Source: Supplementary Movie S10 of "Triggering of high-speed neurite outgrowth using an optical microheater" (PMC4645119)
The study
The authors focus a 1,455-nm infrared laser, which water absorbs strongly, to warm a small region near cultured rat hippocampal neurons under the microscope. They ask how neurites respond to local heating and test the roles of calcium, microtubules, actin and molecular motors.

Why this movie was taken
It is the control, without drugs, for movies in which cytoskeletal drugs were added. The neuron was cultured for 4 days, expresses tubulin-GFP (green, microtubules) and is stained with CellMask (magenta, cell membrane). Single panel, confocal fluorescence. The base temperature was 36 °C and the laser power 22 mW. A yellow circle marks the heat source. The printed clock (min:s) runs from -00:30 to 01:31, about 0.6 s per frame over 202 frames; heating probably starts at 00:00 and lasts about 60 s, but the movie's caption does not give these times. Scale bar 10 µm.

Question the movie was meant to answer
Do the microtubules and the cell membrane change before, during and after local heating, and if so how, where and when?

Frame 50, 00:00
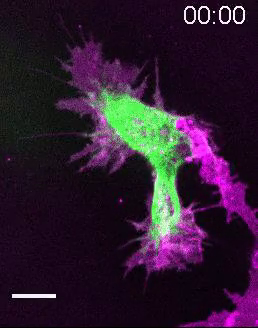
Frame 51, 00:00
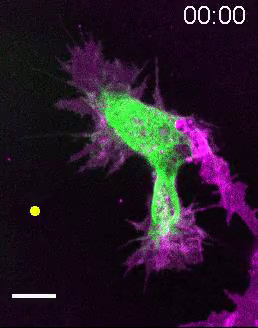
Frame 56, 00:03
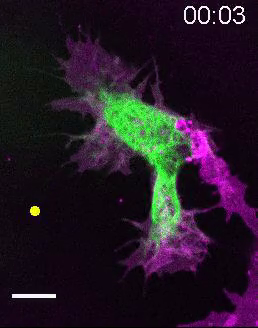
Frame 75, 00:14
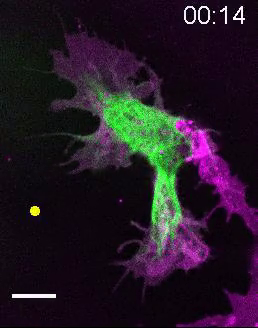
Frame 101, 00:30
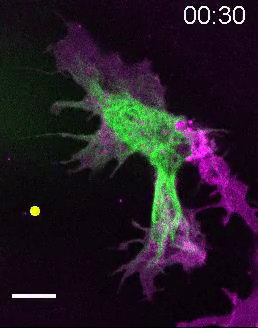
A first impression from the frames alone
The neuron's margins respond to the warming step but not to the cooling step, and the response fades while warmth continues. Within about 3 s of heating onset all three margins spread together by 15-30%. They then stop and recede although the source stays on. The equally abrupt cooling at 01:00 produces no synchronous spread or collapse. A margin that simply tracked temperature, such as one with faster actin assembly when warm, should stay enlarged during heating and shrink on cooling. The pattern looks more like an adapting, one-directional sensor of temperature rise, perhaps a calcium or channel transient, a RhoGTPase pulse, or exhaustion of a limited actin or membrane pool. The shape and timing are seen; the mechanism is inference.

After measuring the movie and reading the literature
Heated neuron edges spread briefly, then pull back
In the one control movie where it could be measured well, the thin edges of a suddenly warmed neuron spread for about 5 to 25 seconds, then pulled back or thinned into fingers while the cell stayed just as warm, and sudden cooling brought no matching burst or collapse.

The test that matters for the reader's idea, a slow ramp against a step, does not exist in this material. What is seen is narrower: thin sheets at a heated neuron's edge spread for seconds and then shrink under steady heat. Why is untested.

Heating dims the membrane dye by about a quarter, and cooling restores it by a matching step. The cell was therefore as warm at 60 s as at 2 s; but the dimming also biases every area measurement. Judged against all pre-heating windows, the fringe and upper lamella clearly respond (2 of 3 margins); the growth cone does not at 3 s, although its edge rays move outward. The claimed 15-30% within 3 s is too large and too early: the fringe peaks at 9-13% after 5-9 s, the upper lamella at 27-35% and the growth cone at 16-25% after 22-25 s, the last depending on threshold. Sheet area then falls while thin processes grow, so much of the recession is conversion into fingers. After cooling the upper edge continues its slow retraction and the rest hardly moves, but little extension was left to reverse.

Two of three cells in the field burst; the right-hand neuron does not. One colchicine-taxol cell spreads and recedes similarly, clearly with a scaled threshold, not beyond its own earlier variation with a fixed one. One cytochalasin cell shows at most +1.5%. That suggests an actin origin without dynamic microtubules, from one cell each. The 1-day neuron in S1 is ambiguous, keeps its area while heated and may shrink on cooling. Fluo-4 in one cell shows no transient at onset, only a slow rise (Fig. 3). Pool exhaustion, GTPase pulses and unequal acceleration of assembly and retraction remain open.

The source paper holds the main idea. Elongation rate is highest just after warming and falls under continued heat (Fig. S7); rapid temperature increase is named as the trigger; an actin phase at 0-20 s precedes reshaping (Fig. 5d). Frames of the drug cells show sheets becoming fingers (Fig. S12). Not plotted is area over time: comparing 1 s with 60 s, control net change is 2.7±10.6% (n=14), which steps over the maximum. Microtubule growth tracked temperature both ways. Limited searches found no matching report.

I rate this a modest extension of a known adaptation. Area per frame in the authors' 14 control, 11 cytochalasin and 8 colchicine-taxol cells, plus heating stopped at 10 s while sheets are extended, would settle it.

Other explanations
1. Quench, threshold or focus artefact alone (7%). For: 27% dimming, mirror-image steps at frames 50/150, growth cone and S12 threshold-dependent. Against: fringe, upper lamella and bottom-right cell exceed all pre-heating 8 s windows even under the threshold biased against them; kymographs show continuous edge movement.
2. Faster actin assembly when warm, nothing else (10%). Against: predicts sustained enlargement; the source also says polymerization temperature-dependence alone cannot explain outgrowth. Faster assembly and retraction with different delays is not excluded.
3. Calcium transient (10%). Against: fluo-4 in S9 (1 cell) dips to 0.92-0.95 at onset by quenching, is near 1.0 at 10 s and 1.05-1.1 at 20 s, no onset transient; Fig. 3 shows slow ramps. For a permissive role: BAPTA-AM and EGTA shorten outgrowth. Limits: 1-day cells, 11 mW, local calcium unseen.
4. Exhausted actin or membrane pool (about 20%; overlaps the best explanation). For: sheets become fingers. Untested.
5. RhoGTPase pulse: untested; Y-27632 had no effect on neurite length, area not measured.
6. Spontaneous protrusion cycle at onset (3%). Against: 0/39 windows for two margins; but the fringe does fluctuate.

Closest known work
PMC4645119 (opened; source) is the nearest: adaptation of neurite elongation to a temperature step, an early actin phase, and cytochalasin-sensitive area gain. Left as new: only the seconds-scale time course of sheet area, its recession at constant temperature, and its similar shape without dynamic microtubules (1 cell).
PMC11609584 (opened at keyword passages; heating review): heat-evoked actomyosin contraction, magnetothermal neurite elongation; no passage found on transient lamellar spreading.
PMC3914813 'Formation of Transient Lamellipodia' and PMC4713067 Rac1 in DRG growth cones (not opened; abstract openings only): transient lamellipodia or protrusion cycles without heat.
Eight keyword searches of open PMC found no adapting lamellar burst to a heat step; closed literature not covered.

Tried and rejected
Fixed, scaled and Otsu thresholds compared; a stricter fixed threshold tested against pre-heating windows weakened the growth cone and S12. Steps at frames 50/150 depend on threshold and are not used. Reduced churn after cooling did not survive (over-)noise matching. Kymograph 'fringe W' was normalisation noise. The local-plateau mask caught background specks in the upper right. S1's fall on cooling (1.17 to 1.10; scaled 8 s -8.5%, fixed -5.2%) may be real shrinkage and speaks against 'no response to cooling' in that cell, but the scaled 3 s change is +2.1%. Earlier claims withdrawn: that S1 repeats the burst, and that cytochalasin D abolishes it.

